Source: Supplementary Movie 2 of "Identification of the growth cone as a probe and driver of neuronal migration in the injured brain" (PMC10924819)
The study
The authors culture migrating neurons from the ventricular-subventricular zone of newborn mice and film the tip of the leading process (the long process at the front of the cell), testing how it and the cell body behave with different extracellular matrix molecules. They also study injured mouse brain.

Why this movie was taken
It is a stripe assay comparing two coatings. Neurons are embedded in Matrigel containing chondroitin sulfate (CS), a matrix component abundant in injured brain. The dish carries stripes (magenta, also marked by bars beside each panel), with uncoated dark areas between them. Left panel: control stripes (albumin only). Right panel: stripes with syndecan-2 (Sdc2), a heparan sulfate proteoglycan. Green is Venus-CAAX, marking the cell membrane; red is DsRed, expressed in the same cells; overlap looks orange to yellow. Super-resolution confocal images, shown as maximum projections. Each panel has its own clock in minutes, running from 0 to about 29.4 min; the exact frame interval for this movie is not stated. Scale bars 10 µm.

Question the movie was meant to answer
In CS-containing Matrigel, how do the leading process tip and the cell body behave over time at control stripes and at Sdc2 stripes?

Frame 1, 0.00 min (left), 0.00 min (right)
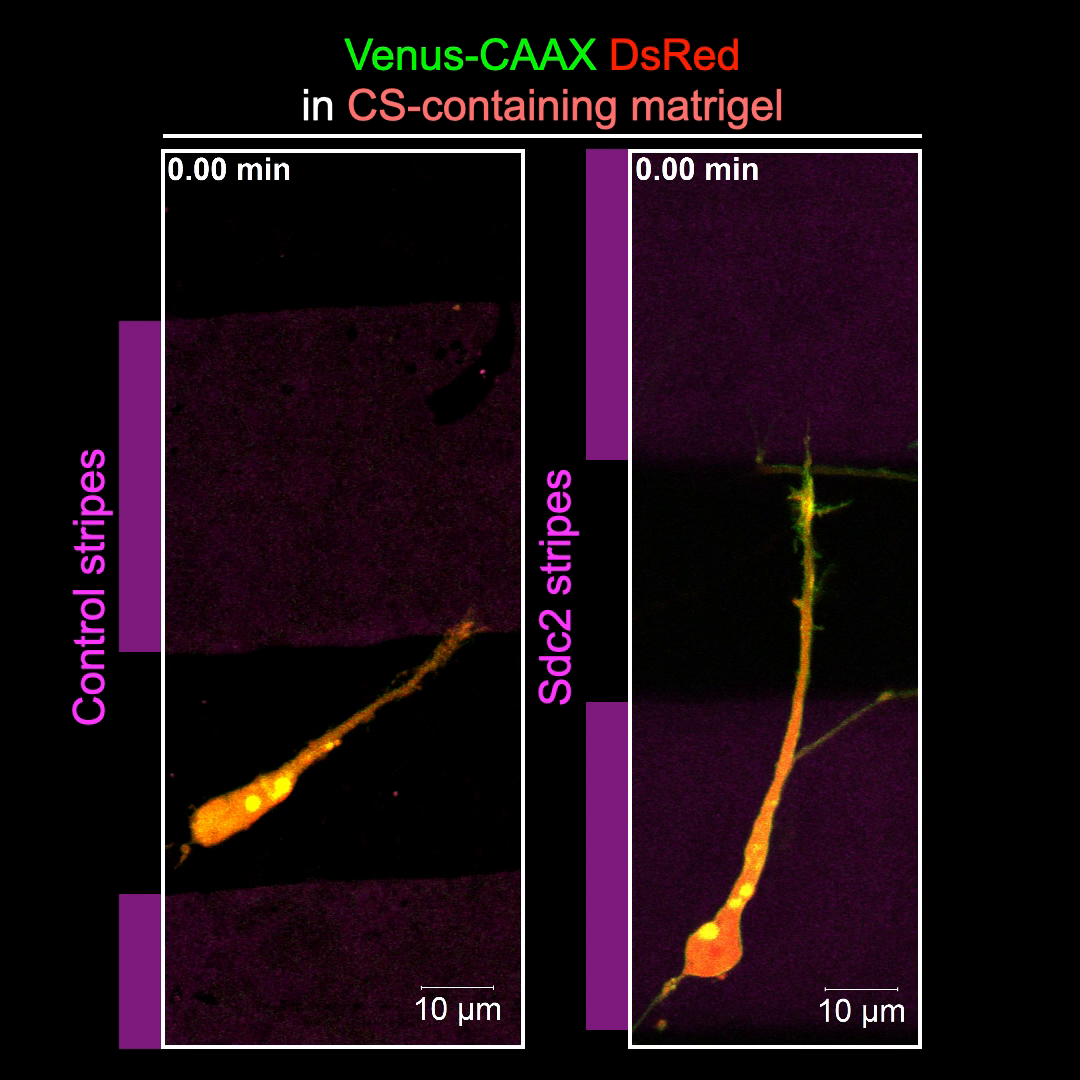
Each panel follows a newborn neuron from the ventricular-subventricular zone, a cell type known to migrate in steps: the leading process extends and explores, then the nucleus and cell body are pulled forward and the rear retracts. The tip probably acts like an axonal growth cone, with actin-driven filopodia sampling the matrix. In axons, CS and heparan sulfate chains can act oppositely through the shared receptor PTPσ, CS restraining growth and heparan sulfate favouring it (PMC8242577). The experiment asks whether the heparan sulfate proteoglycan Sdc2 can change tip behaviour despite surrounding CS, and whether the cell body follows.

Both neurons begin polarised, each already probing a stripe. The control neuron's soma lies in the uncoated gap, and its short process ends in a small splayed tip whose foremost projection lies about 3 µm inside the albumin stripe. The Sdc2 neuron's rounded soma sits on one Sdc2 stripe, while its much longer process spans the gap and sends a single faint filopodium about 3.5 µm onto the next; membrane-rich filopodia, strong in Venus-CAAX, cluster behind it, still over the gap. A thin labelled process, probably another cell's, crosses the tip along this border, so neighbour contact is a second possible cue there. The neuron also carries a thin side branch and a trailing process. Bright Venus-CAAX bodies at the front of both somata, in the Sdc2 neuron a large one and a smaller pair ahead of it, are probably internal membranes, perhaps Golgi or endosomes. One frame cannot show whether either cell is advancing.

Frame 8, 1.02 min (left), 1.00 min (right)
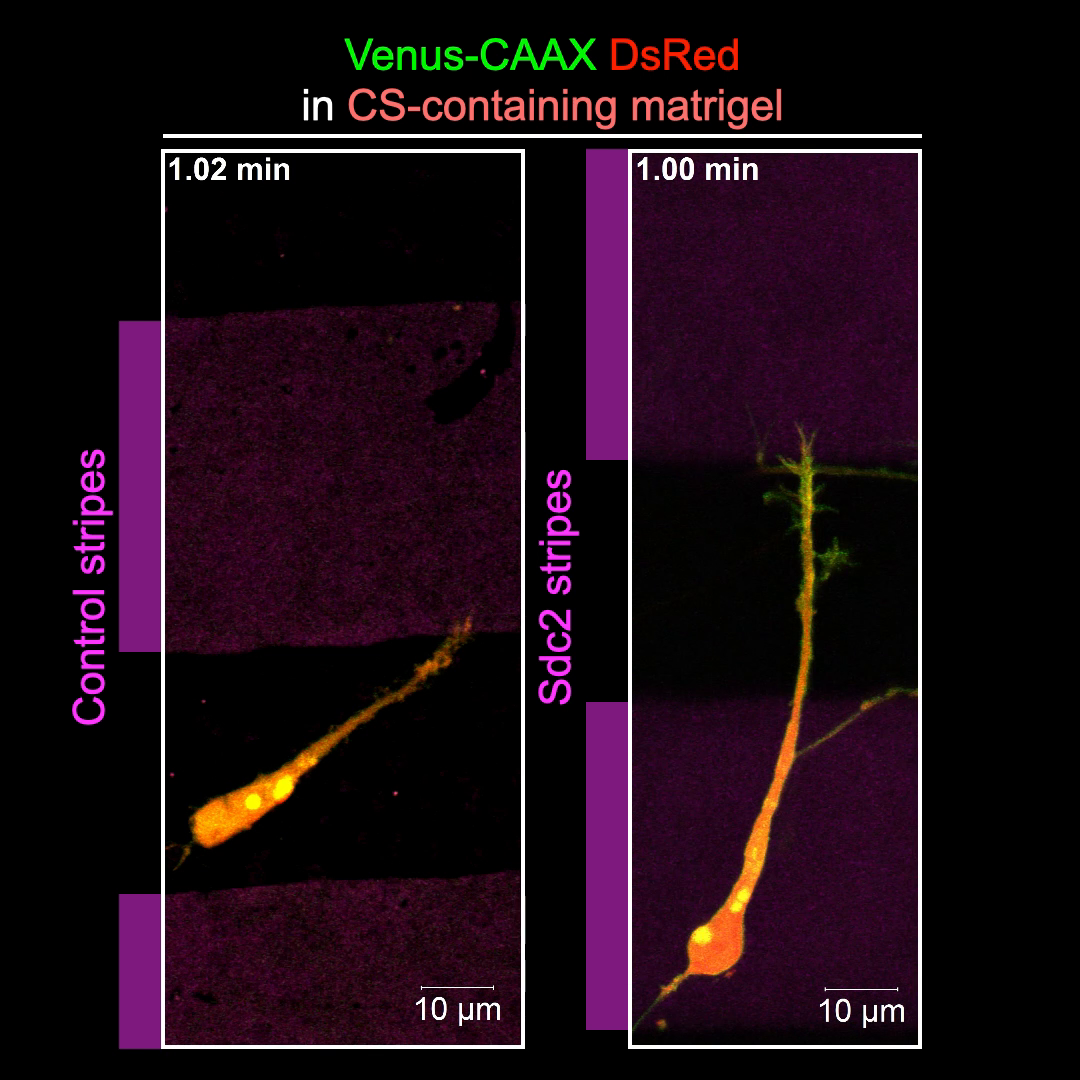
Both neurons are remodelling their leading edges faster than they are moving. In the Sdc2 neuron, filopodia fan out where the tip meets the next stripe, and a separate Venus-CAAX-rich tuft sprouts from the shaft behind it, still over the uncoated gap. This probably reflects local actin polymerisation pushing membrane outward. Because protrusions arise on both surfaces, one minute cannot show that Sdc2 triggers or stabilises them.

The control neuron's tip loses its sideways splay and narrows to a few short projections on the albumin, reaching no farther. Membrane and cytoplasm gather instead in a swelling with a dark centre, a few micrometres behind the border and still in the gap, while the signal on the stripe falls by nearly half. That could be early collapse or ordinary turnover of protrusions.

Neither soma makes an obvious forward step. The Sdc2 neuron's bright internal bodies shift rearward by about a micrometre, while a bright spot in the control process ends up about 3.5 µm closer to its soma, possibly a vesicle carried inward. Exploration at the tip is therefore uncoupled from soma movement so far.

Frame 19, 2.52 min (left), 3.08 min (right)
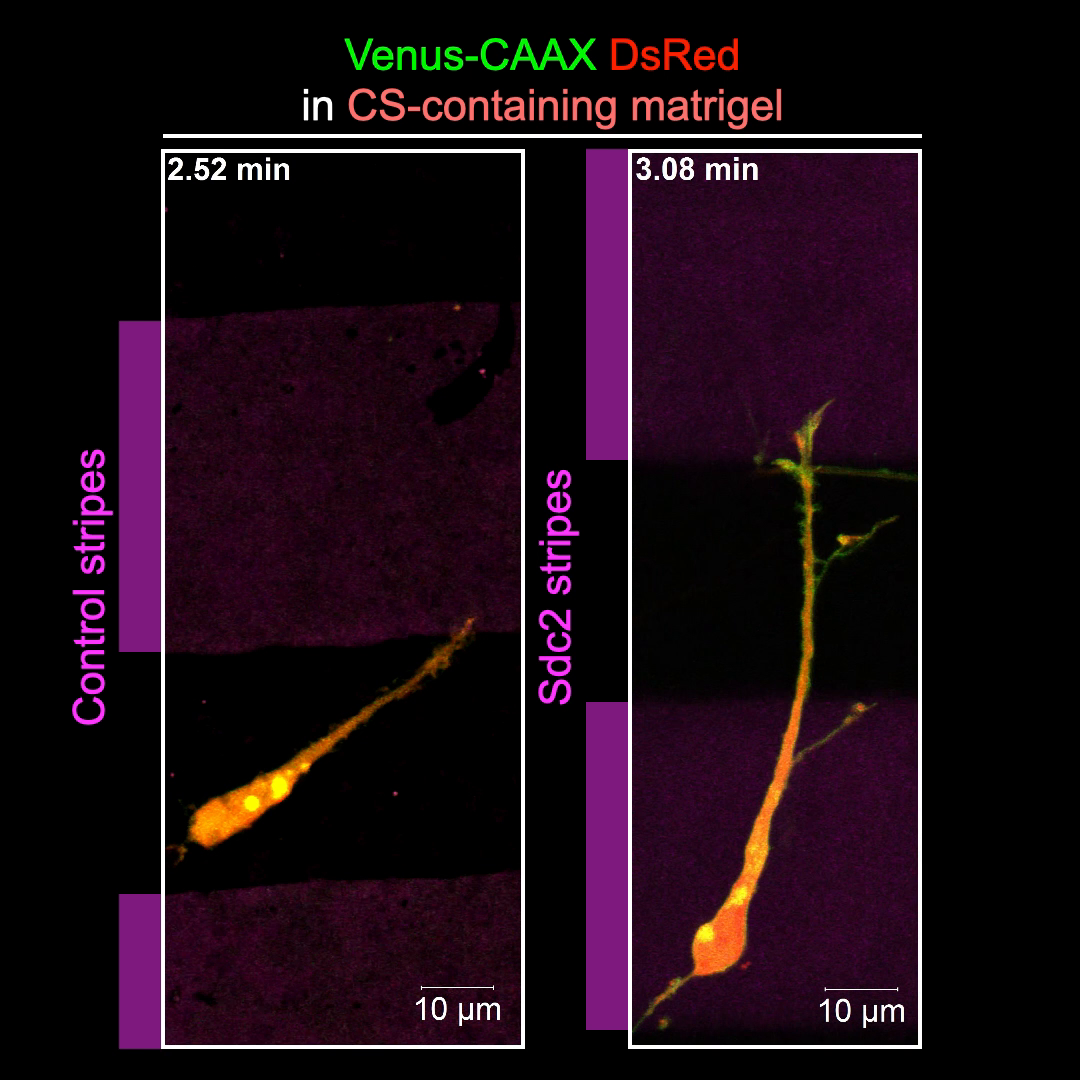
The Sdc2 neuron is concentrating its front on the stripe. Its tip advances roughly 3 to 4 µm onto Sdc2, and DsRed becomes clearer inside the new protrusions, so cytoplasm is probably filling the membrane-rich filopodia as they consolidate. Over the same two minutes, most of the fine filopodia along the shaft in the gap retract, which fits preferential stabilisation on Sdc2. It is not exclusive, though: the tuft over uncoated substrate resolves into a thin side branch with a DsRed-containing swelling and a fine extension. The older side branch nearer the soma shortens and ends in a bulb, as a retracting process would.

The control tip narrows further to a point that stays on the albumin, yet it holds under half of the membrane signal it began with. The swelling remains behind it in the gap, so the tip keeps its contact while most of its bulk has drawn back. The bright spot in its process moves a little nearer the soma.

The Sdc2 soma tapers at its rear and its bright body sits about half a micrometre further forward, reversing part of the earlier rearward shift. That could be early traction, but it is too small to call a step. The control soma stays put.

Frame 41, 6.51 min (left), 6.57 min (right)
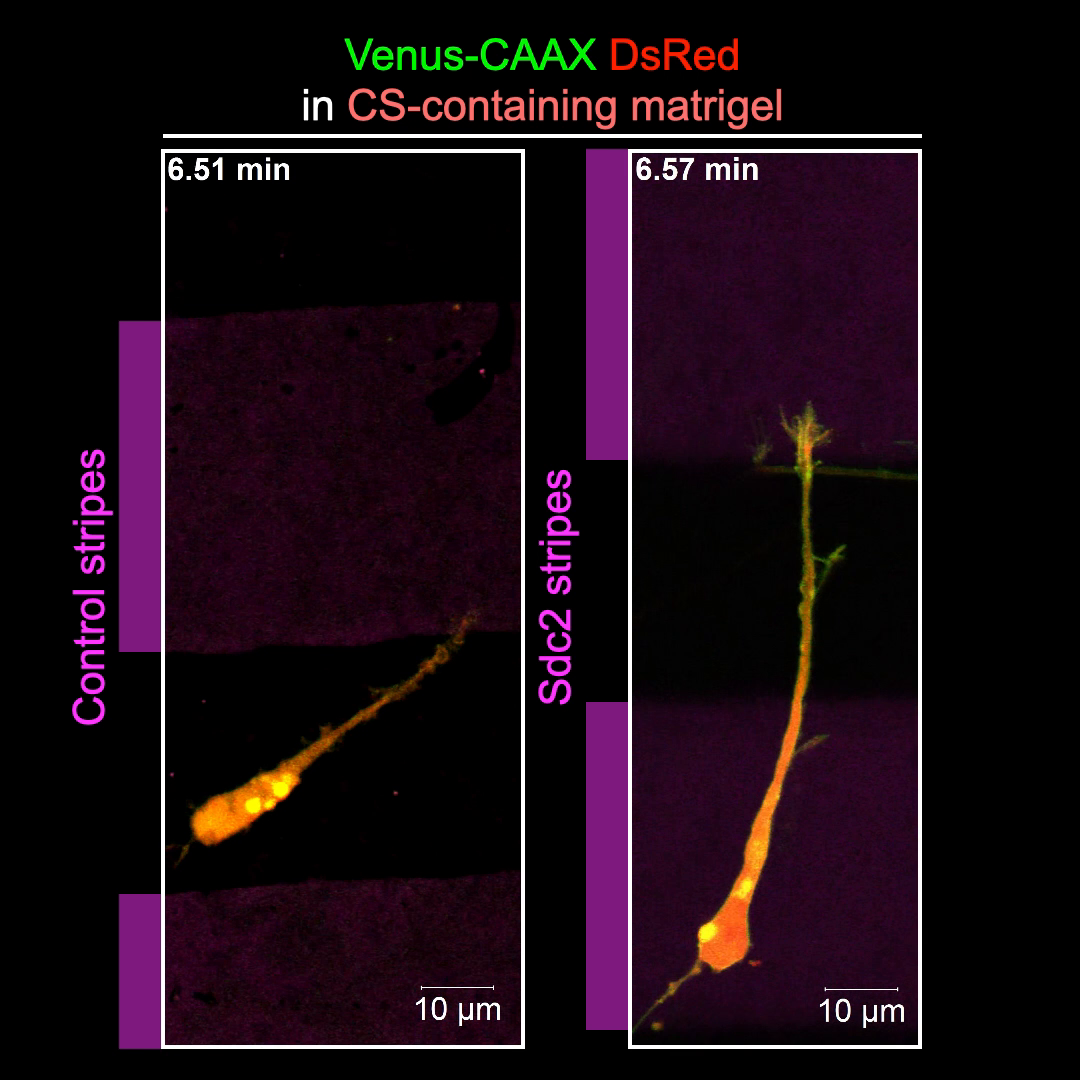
The Sdc2 neuron converts its tip into a spread, growth cone-like fan while dismantling competing branches. After thickening on the stripe, the tip splits into several Venus-CAAX-rich filopodia around a DsRed-containing core, yet reaches no farther onto Sdc2. The cell is spreading its front rather than lengthening it, probably through actin assembly and new adhesions. Meanwhile both side branches shrink by half or more: the one in the gap, and the older one over Sdc2. Because the latter retracts while lying over Sdc2, the coating alone may not preserve a protrusion, and dominance of the main tip may matter too; a projection cannot confirm, however, that this branch touches the coating.

The Sdc2 soma has edged forward, by about 1.5 µm at its rear and 1 µm at its front bright bodies, continuing the earlier hint of traction, but still short of a full step.

The control tip is at its weakest so far: it frays into short, faint projections on the albumin and is joined to the ring-like swelling in the gap by only a thin strand. Its bright spot reaches the bodies at the front of the soma, completing its inward trip, and the soma stays put.

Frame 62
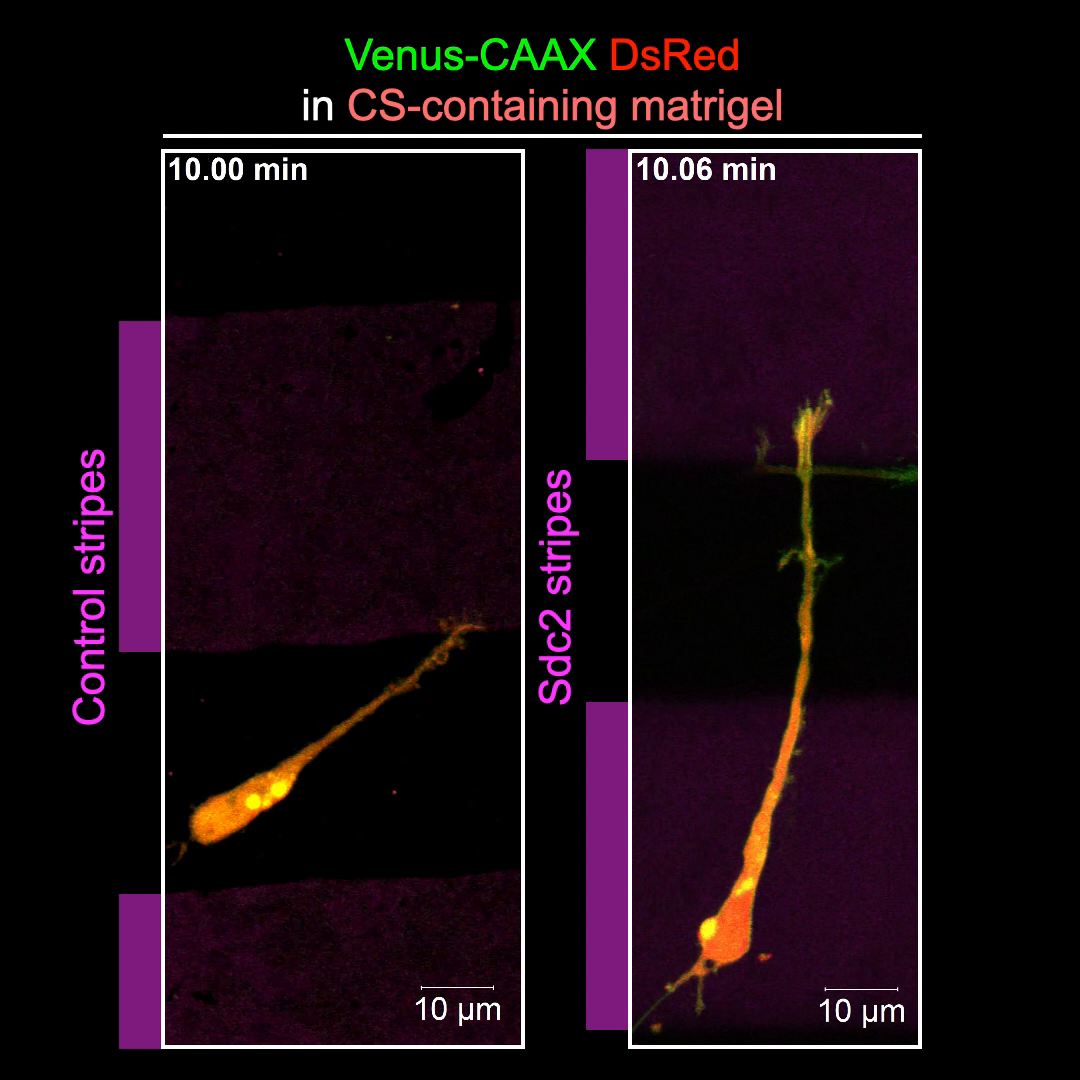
The Sdc2 neuron is turning its spread front into a directed advance, though with a setback. Its filopodia lengthen onto the stripe and gain roughly 4 µm of reach by about 9 min, then give back about half as the fan folds into a tight bundle angled to one side. DsRed persists in the tip core, so the foothold outlasts individual filopodia, probably through continuing actin turnover and adhesion.

The older side branch over Sdc2 is now nearly resorbed. A new sprout opposite the remaining gap branch, however, shows that the main tip does not suppress protrusion everywhere.

The soma becomes more tapered, and its bright bodies move forward by only about half a micrometre. Its rear draws into the trailing process, where a new short branch emerges beside a small dark spot, perhaps a vacuole or a membrane loop. This looks like rear remodelling under tension, but not yet a full somal step.

The control tip splays sideways along the albumin border instead of entering the stripe, and its soma remains stationary.

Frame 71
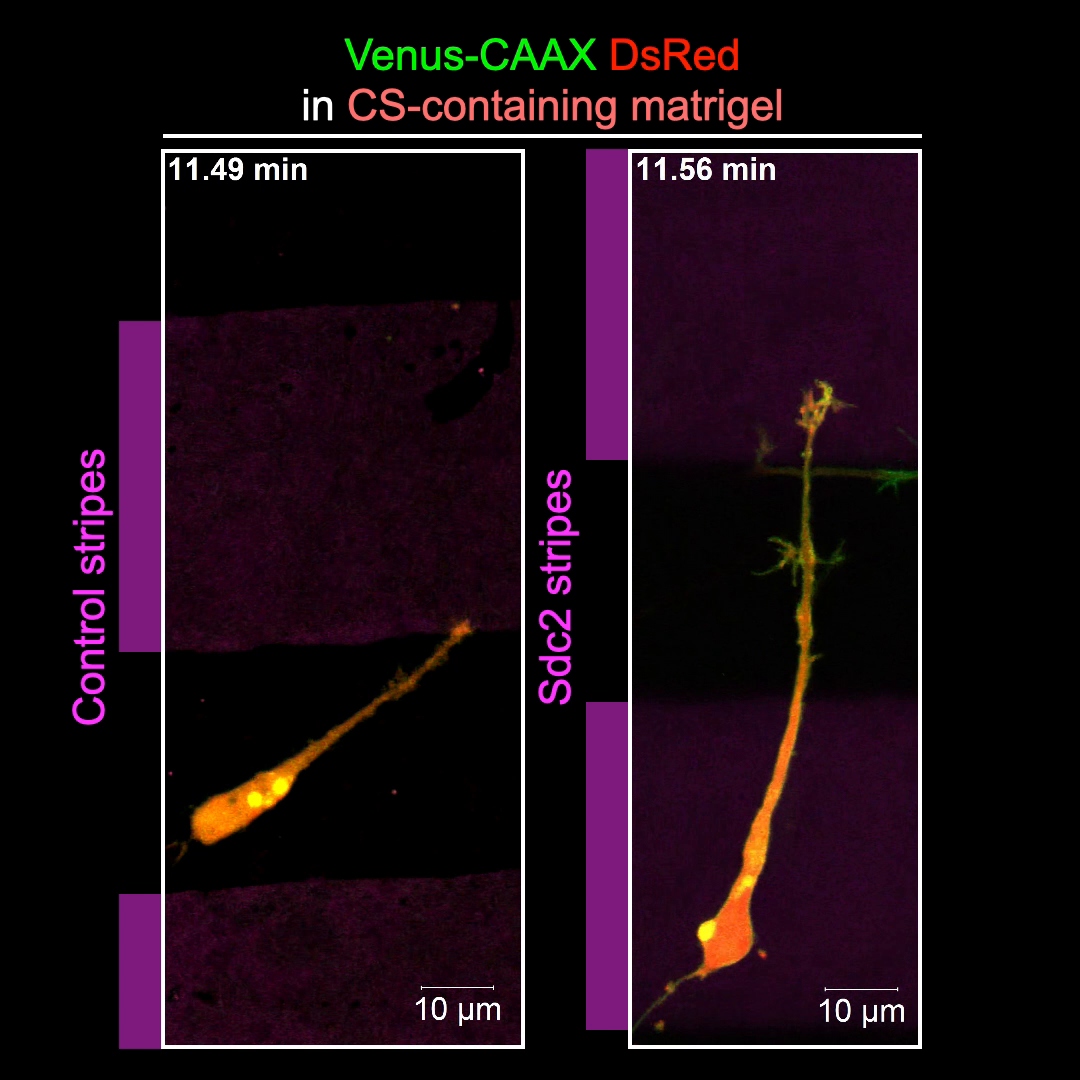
The Sdc2 neuron rebuilds its front farther onto the stripe. The folded filopodial bundle reopens into a knobbed, curled fan, regaining roughly 1 to 1.5 µm of reach. DsRed gathers in the fan, while the process behind it narrows near the stripe border. Cytoplasm is therefore probably moving into the new front, as when a growth cone consolidates its neck.

The tip does not monopolise growth. The branch over the uncoated gap fills with DsRed, then breaks into several fine filopodia, reversing its earlier shrinkage. Sdc2 contact is clearly not required for protrusion.

At the rear, the new short branch is resorbed within about a minute and the dark spot disappears with it, favouring a transient membrane loop over a lasting vacuole. The two bright bodies shift about half a micrometre apart, the front one forward and the rear one slightly back, so the soma is changing shape, not stepping.

The control tip gathers its sideways splay into a compact point at the albumin border, and its soma stays put.

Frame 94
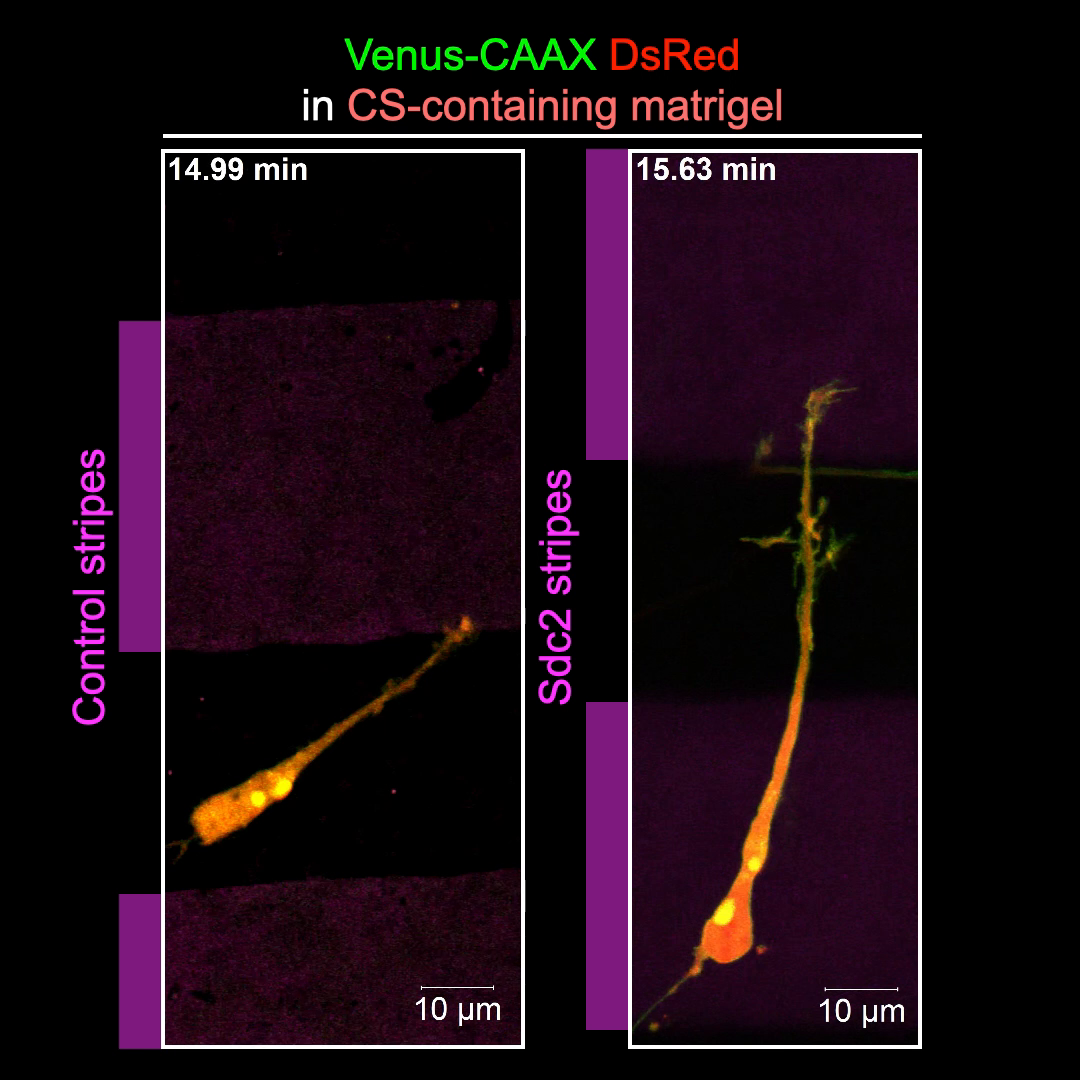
The Sdc2 neuron is moving its internal contents forward in sequence, the strongest sign yet of somal translocation. The front Venus-CAAX-rich body shifts 2.5 to 3 µm into the swelling at the base of the leading process by about 13.6 min, then pauses. The rear body stays at the soma's flank until the last minute, then moves about 3 µm forward. In other migrating neurons, centrosome and Golgi enter such a swelling before the nucleus follows, but these bodies' identity is unconfirmed. The rear rounds up, leaving a thickened base on its trailing process, which suggests contraction or tension release. Its edge gains only about 1 µm, so the step is incomplete.

The tip keeps its foothold on Sdc2, folding and reopening its filopodia with no net gain in reach. Traction may therefore not require continued extension. Branches over the gap also persist and remodel.

The control tip still turns over short projections at the albumin border, and its soma does not step.

